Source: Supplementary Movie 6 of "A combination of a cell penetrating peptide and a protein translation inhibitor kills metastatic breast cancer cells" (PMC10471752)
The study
The authors work with NAF-1 44-67, a cell-penetrating peptide derived from the human mitochondrial/ER membrane protein NAF-1 (CISD2). They apply it to cultured human breast epithelial cell lines, alone or with cycloheximide (CHX), an inhibitor of protein synthesis, and follow cell survival, shape, vesicles and protrusions.

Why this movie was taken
It is one of a set in which three cell lines each receive peptide alone, CHX alone, or both. Here MDA-MB-157 cells, a human metastatic breast cancer line, receive 15 µM peptide plus 100 µM CHX. Live cells are imaged at 37 °C and 5% CO2 on a BioTek Lionheart FX, in a single panel: grey is transmitted light (phase contrast), and red is propidium iodide (PI), present in the medium, a dye used to report cell death because it enters cells whose plasma membrane has become permeable. The printed clock (h:min:s) starts at 0:00:00 and reads 13:34:00 in the last usable frame; the frame interval is not stated for this movie. Scale bar 100 µm.

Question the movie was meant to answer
Do MDA-MB-157 cells given peptide and CHX together change in appearance or take up PI over time, and if so, when and in which cells?

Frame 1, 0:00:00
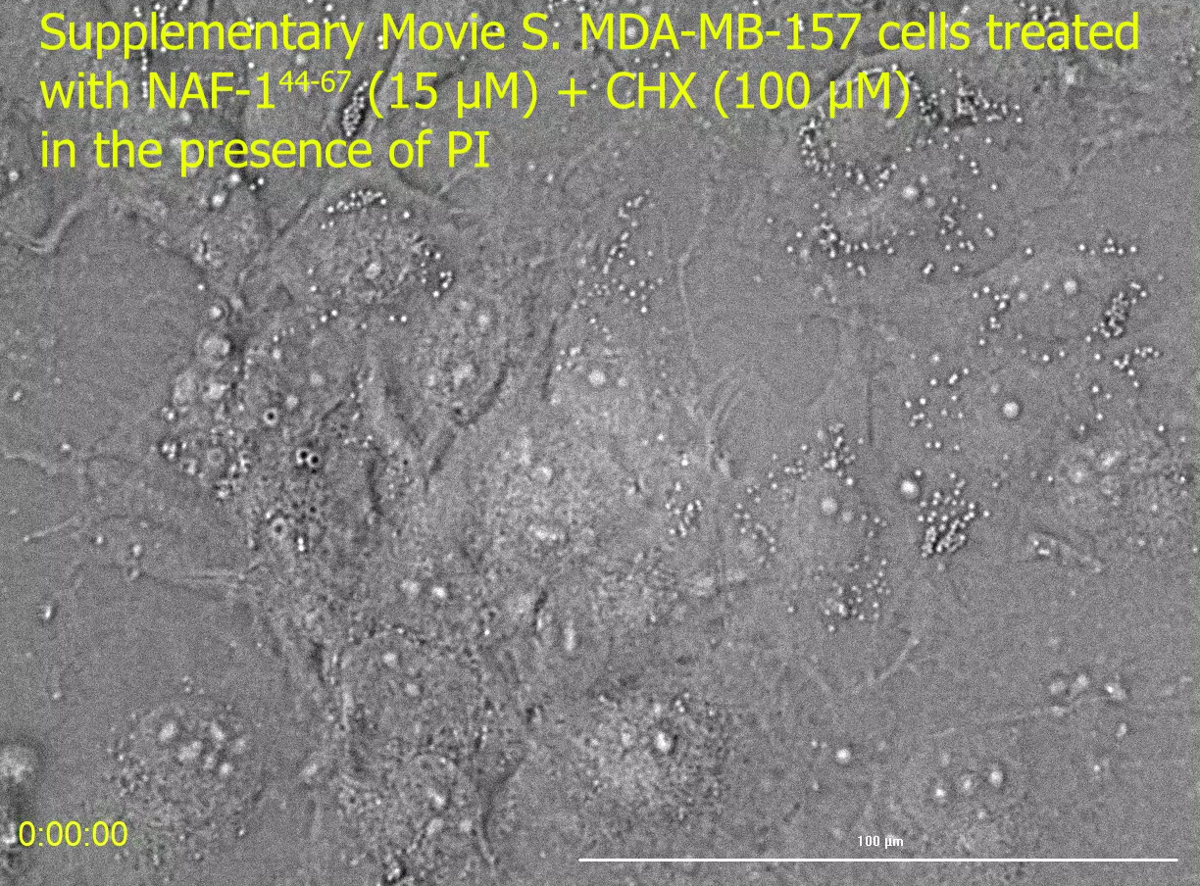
These MDA-MB-157 breast cancer cells grow as a sparse, adherent layer, each held flat by its cytoskeleton and attachments to the substrate and sealed by a plasma membrane that normally excludes PI. If that barrier fails, PI can reach nucleic acids and fluoresce brightly, chiefly in the nucleus; it reports permeability, not the route to death. The experiment combines two stresses. CHX blocks translation elongation on ribosomes, so short-lived proteins, including some that restrain death, cannot be replaced. The NAF-1-derived peptide enters cells and, as a fragment of a mitochondrial/ER protein, could disturb membranes or organelles, though this movie cannot show its target.

At clock zero the cells are intact by this measure: no nucleus carries PI signal, and the cells remain well spread, with thin processes reaching across the gaps between them. Rounded, smooth nuclei contain bright bodies, probably nucleoli. Many cells hold clusters of small refractile granules around the nucleus, most likely lipid droplets, and the crowded cell group at left also contains larger ring-like vesicles. These could be endosomes, macropinosomes or vacuoles; since the delay between treatment and filming is not given, they may be the cells' ordinary state or an early response.

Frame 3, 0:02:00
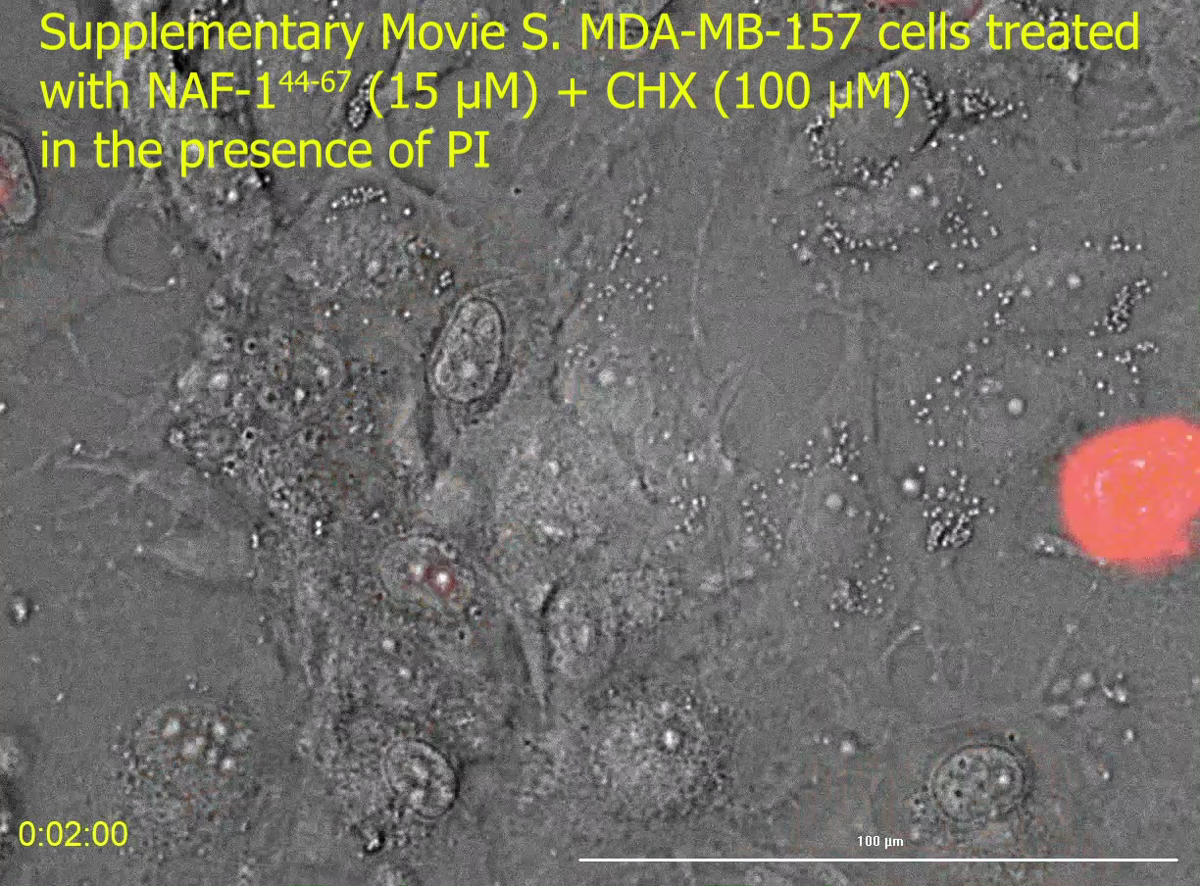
Plasma membranes are failing cell by cell. Within two minutes on the clock, PI has flooded the cell at the right edge, whose droplet-rich neighbours still exclude it. Two other nuclei, one at the left edge and one in the central group, show only faint PI, in the latter concentrated over its nucleolus-like bodies. This fits dye just beginning to enter and bind nucleolar RNA.

Several nuclei, including some without visible PI, have gained a crisp, dark rim and coarser contents. Their cytoplasm has probably lost soluble material or taken up water, making the nucleus stand out; a focus shift may contribute, but nearby nuclei did not sharpen. If so, the change may precede visible PI entry.

The speed suggests direct membrane damage more than gradual loss of short-lived proteins under CHX, although unknown pre-exposure leaves both possible. Peptide alone does not act this fast in the companion movie of this cell line, where every visible cell still excludes PI at about 24 minutes, so CHX may already be lowering the cells' resistance. The PI glow of the first stained cell is saturated and hides the shape of its nucleus, so it cannot yet tell necrosis from apoptosis.

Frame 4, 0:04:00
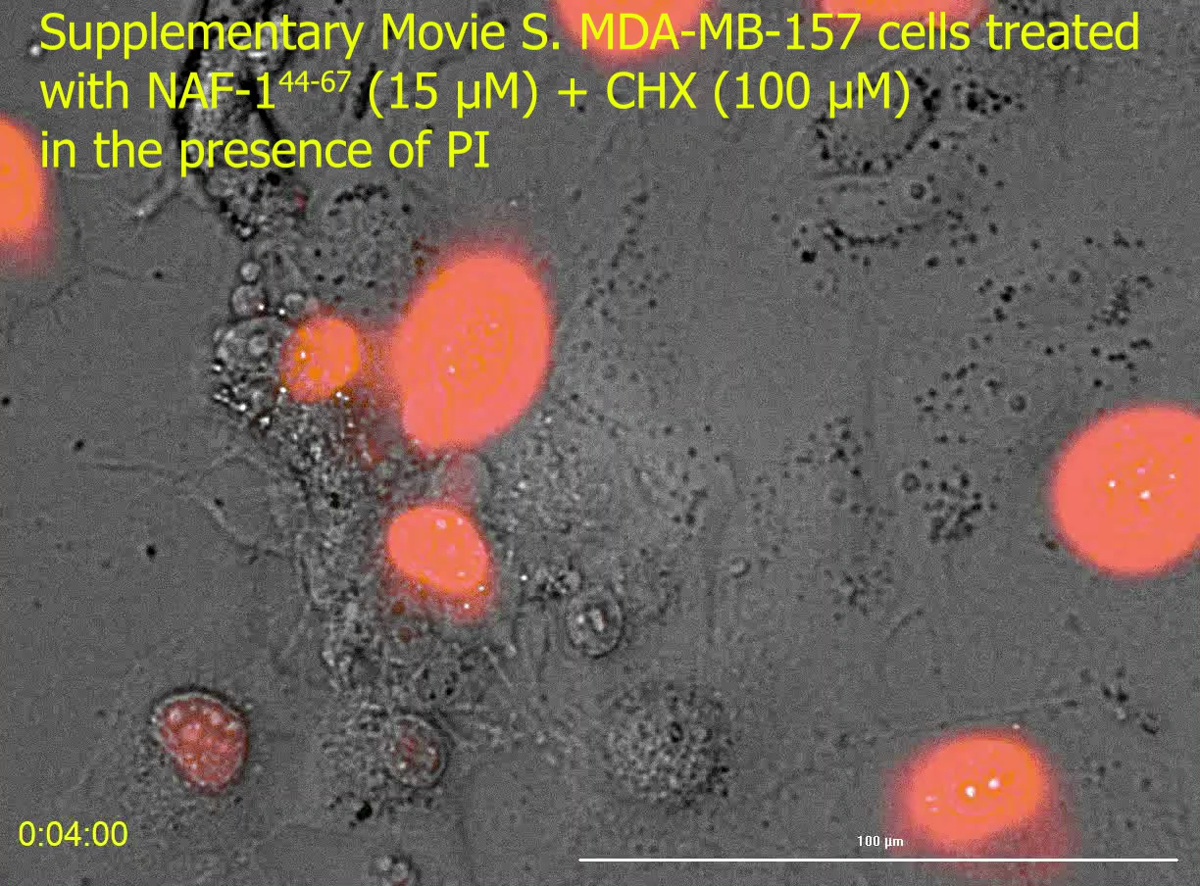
Membrane failure has reached three nuclei in the crowded group and has spread beyond it, while the droplet-rich cells on the right still exclude PI. Two nuclei that were sharply outlined but unstained, one in the central group and one at lower right, are now filled with PI, supporting the idea that this sharpening marks a cell about to leak. The nucleus with faint nucleolar signal has also filled. Entry is uneven: another sharp-rimmed nucleus has gained only faint PI, and the lower-left cell is midway, so cells probably differ in when they fail or how permeable they become.

In the crowded group, round, pale blebs now bulge beside a small PI-positive nucleus. Membrane has probably detached from a weakened actin cortex as water entered; blebbing alone does not separate necrosis from apoptosis.

The saturated PI glow extends well past the nuclear outline in the largest cells, so neither nuclear size nor fragmentation can be judged from it.

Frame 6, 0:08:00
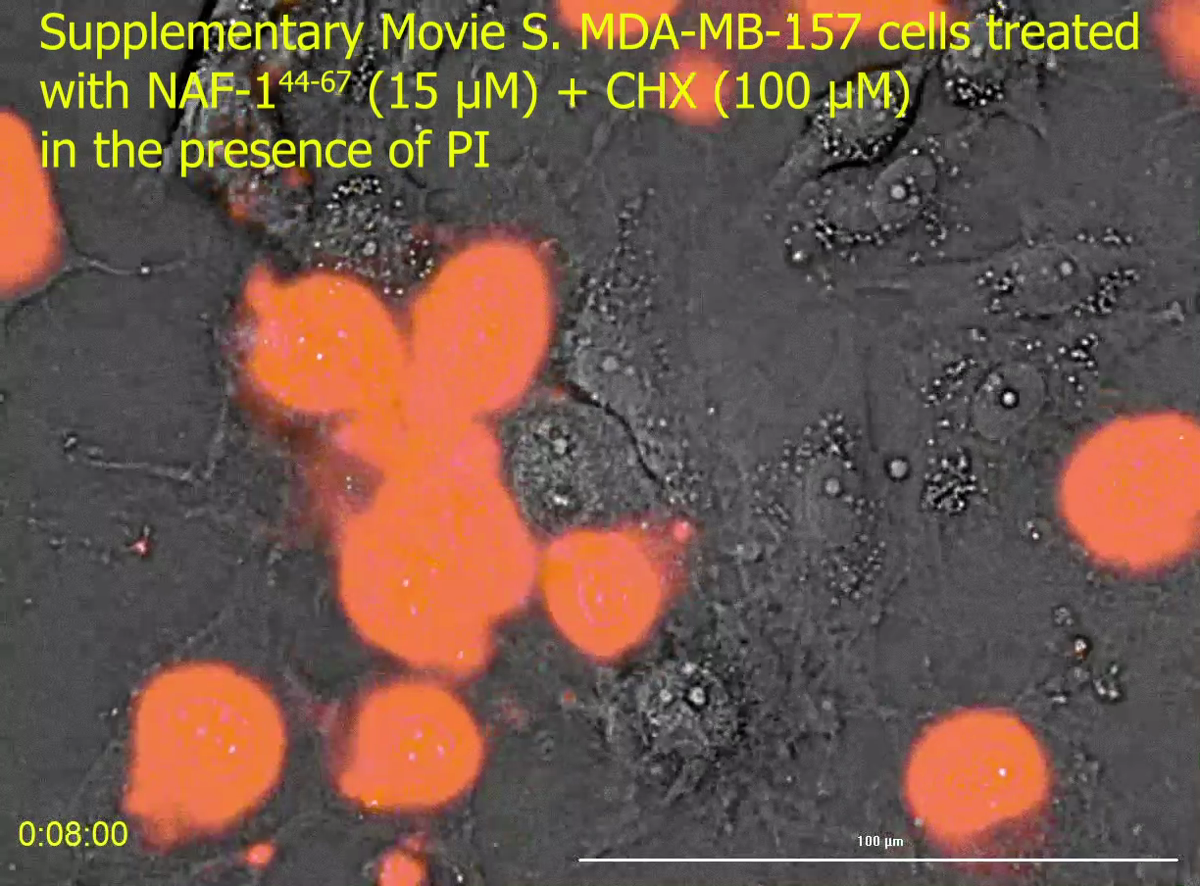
Membrane failure now runs to completion in the cells that had begun to leak, while another set holds out. The cell below the crowded group shows the course best: faint PI over its nucleolus-like bodies at 4 minutes becomes a filled nucleus, then a saturated glow by 8. Its neighbour with a sharp-rimmed, unstained nucleus went from no signal to saturation within two minutes, so the nuclear sharpening again preceded PI entry. Once the barrier opens, dye probably loads nucleic acids within minutes; the cells differ mainly in when they open and how far.

The droplet-rich cells on the right still exclude PI, but so do a granular cell at lower centre and one beside the stained group, so abundant droplets are not required for resistance. Peptide uptake or membrane repair may differ between cells. Their droplets and nucleoli brightened together across the field, probably a focus shift, so their sharper nuclei should not be read as impending leakage.

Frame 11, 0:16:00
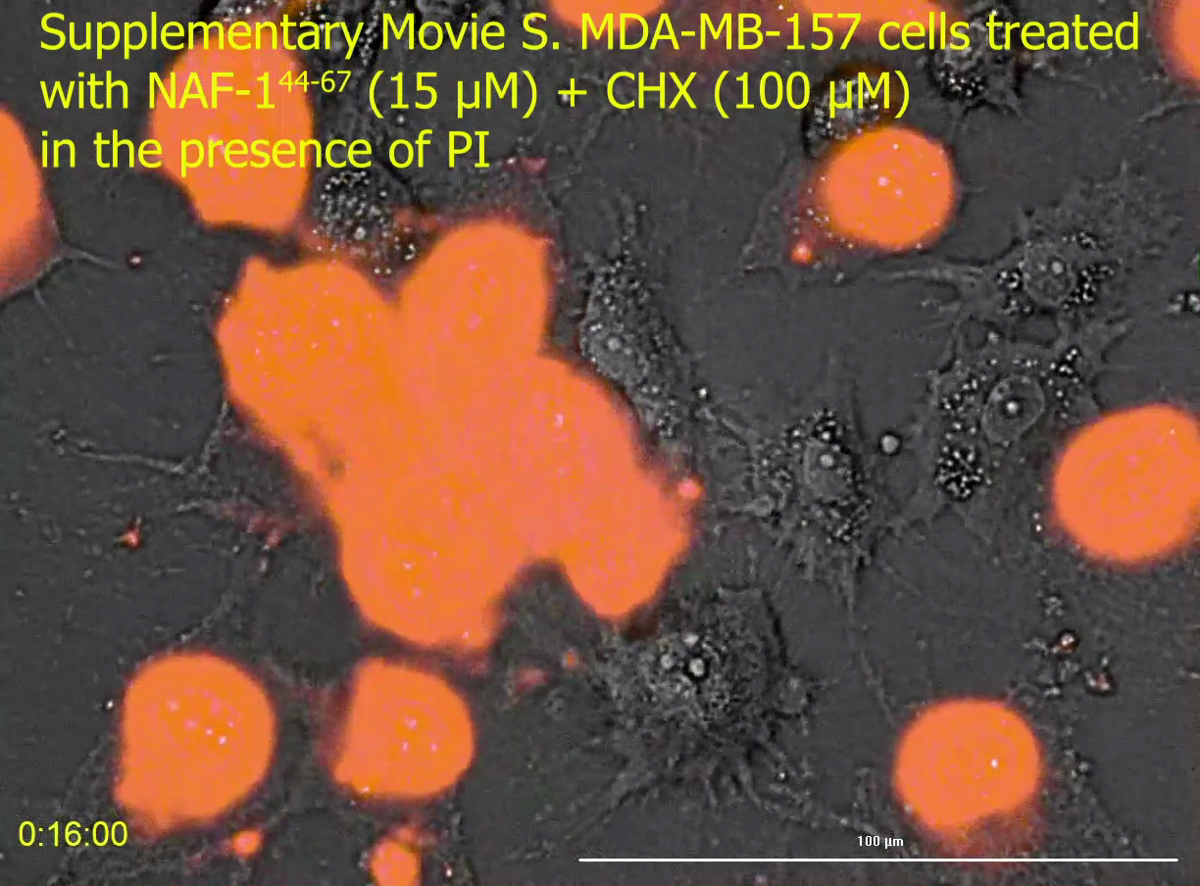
Resistance to membrane failure is proving to be delay in at least three cells. After little new entry up to 10 minutes, the holdout beside the stained group and one droplet-rich cell at upper right both admit PI by 12. The first shows faint signal over nucleolus-like bodies, then a filled nucleus at 14 and saturation at 16; the second is already brightly filled at 12. A cell above the crowded group on its left, partly behind the title, carries only PI patches until 10 minutes, is brightly stained by 12 and saturates by 14. Opening is thus staggered, and permeability probably rises at different rates. Droplets clearly do not guarantee protection.

The remaining PI-negative cells are also changing: the lower-centre cell and several on the right have drawn in their thin margins, leaving spiky projections, probably retraction fibres still anchored to the substrate. Cortical contraction or weakening adhesion could cause this, perhaps after ion or calcium entry, though neither is measured. Focus may sharpen the edges, but the widened gaps support real retraction. PI exclusion therefore does not mean these cells are unaffected.

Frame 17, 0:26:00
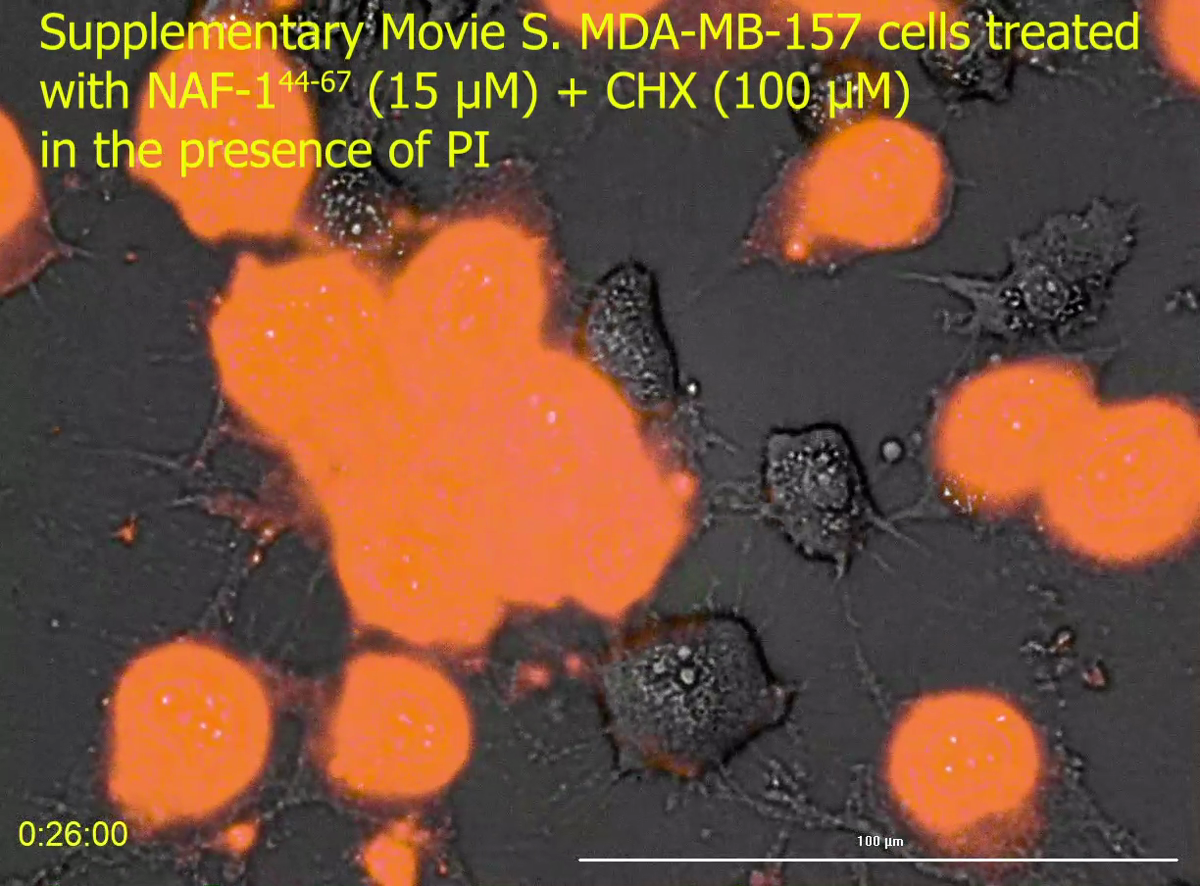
The surviving cells now split into two courses: one leaks while still spread, and the others contract while still excluding PI. The droplet-rich cell beside the right-edge casualty keeps its flat shape and sharply outlined nucleus to 20 minutes, then fills with PI by 22 and saturates by 24. Its nucleus was crisp beforehand, so I dismissed sharp rims too broadly at 8 minutes, although one case does not make them a reliable predictor.

The central droplet-rich cell, the lower-centre cell and the elongated one beside the stained group progressively draw in their spiky margins. They become compact, dark-edged and probably thicker, leaving thin fibres on the substrate; the upper-right cell narrows less. Actomyosin contraction with loss of adhesion would explain this, and such active pulling would need ATP, but passive recoil is possible. Large retraction is therefore not a required step before leakage. PI fringes the lower-centre cell's edge without staining its nucleus, perhaps bound to surface material, so this is not yet clear entry.

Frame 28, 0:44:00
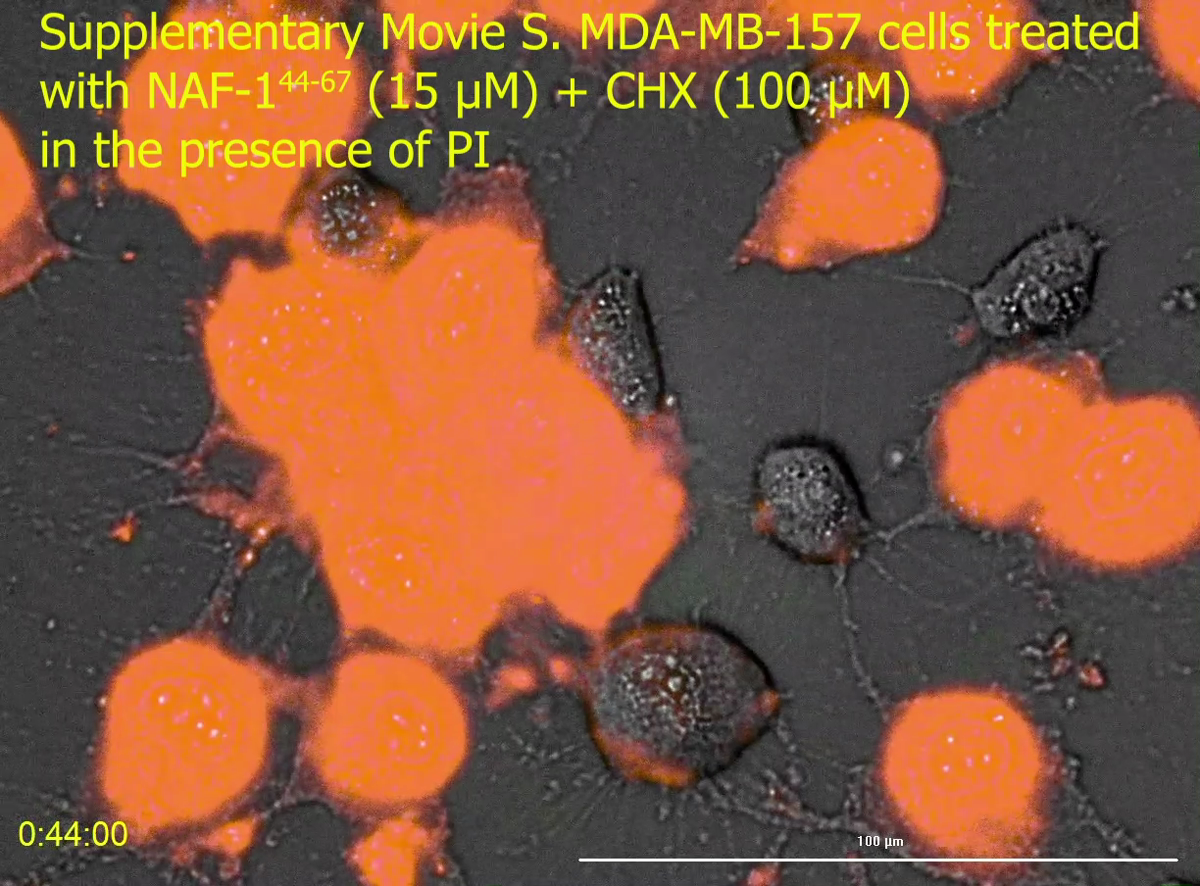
The remaining PI-excluding cells keep contracting, and the wave of membrane failure slows without stopping. A compact, dark-edged cell at the top right, partly behind the title, excludes PI until 36 minutes and is flooded by 38; it is the only clear new filling in this interval, and it had contracted first. The upper-right cell, which lagged at 26 minutes, draws in its broad, spiky margin and becomes a smooth oval, mostly after 36 minutes. The central cell rounds up, leaving long thin fibres on the substrate. Leaked cells show no comparable contraction, though their glow hides many edges; this favours active actomyosin pulling in cells that still have ATP.

PI at the cell margins has become more common: it thickens around the lower-centre cell and appears along the central and elongated cells. In the lower-centre cell, faint PI also builds up over the nucleolus-like bodies from about 36 minutes while the cytoplasm away from them stays nearly unstained, so its barrier is probably already leaking slowly. The central and elongated cells' nuclei stay unstained. The small granular cell above the crowded group also rounds up within a PI-stained rim, partly neighbouring glow. The marginal PI may be bound to nucleic acids shed by dead cells, or mark locally leaky edges; the movie cannot yet distinguish these.

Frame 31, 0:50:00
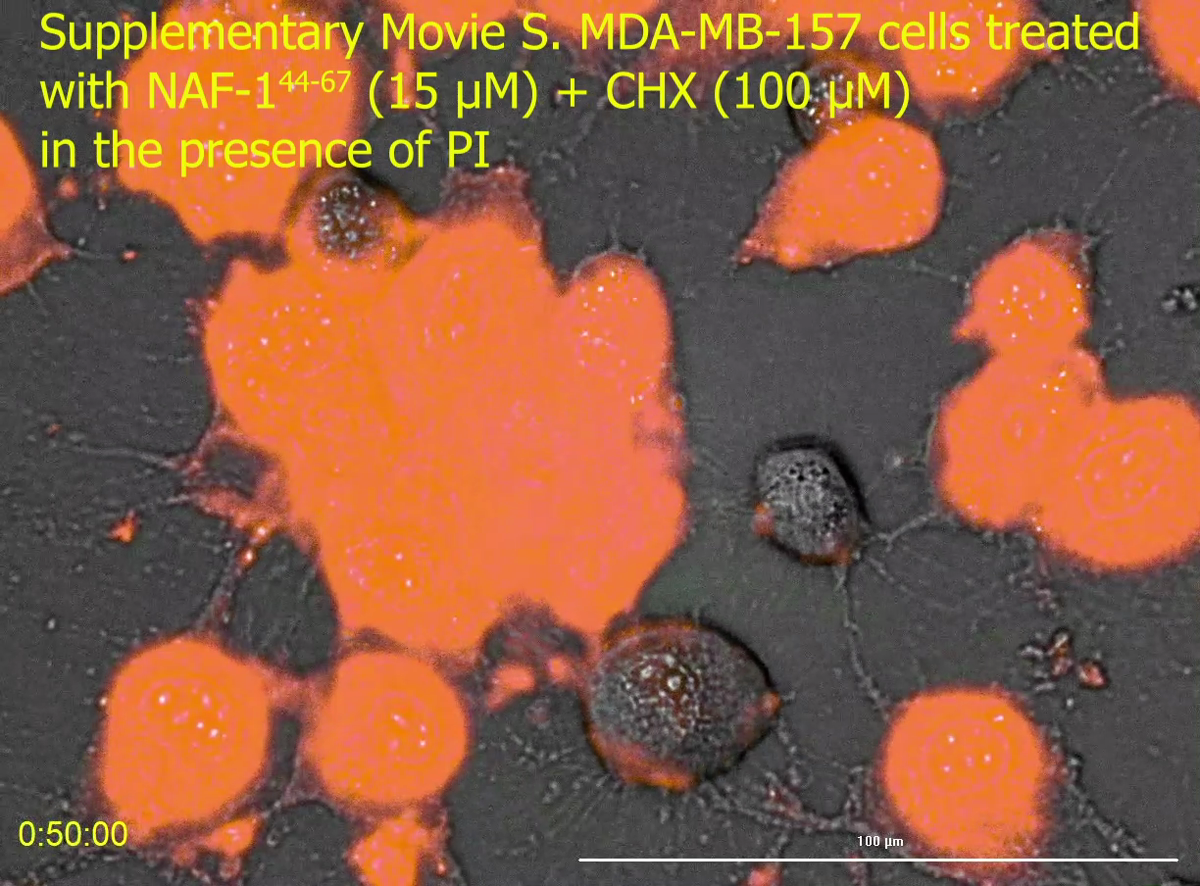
Contraction is ending in membrane failure in two more cells, which had drawn in while excluding PI and give way within minutes of each other. The elongated cell beside the stained group has an unstained nucleus at 46 minutes and is flooded with PI by 48. The upper-right cell abruptly shrinks from an oval to a compact round body between 46 and 48 minutes, with at most a trace of PI at its edge, then is saturated by 50. As it opens, its dark rim disappears and its outline spreads again, so the contracted state ends with the barrier, probably through loss of cortical tension or water entry. A calcium influx through early membrane damage could drive that last contraction, or its remaining adhesions may simply have let go; neither is measured.

The two courses I separated at 26 minutes therefore reach the same PI-permeable state, and the slowing before 44 was a lull. Marginal PI looks like a poor predictor of timing: the upper-right cell had little before failing, whereas the lower-centre cell, with a thick PI fringe and faint PI over its nucleolus-like bodies, has not yet filled. The compact central cell also still holds out.

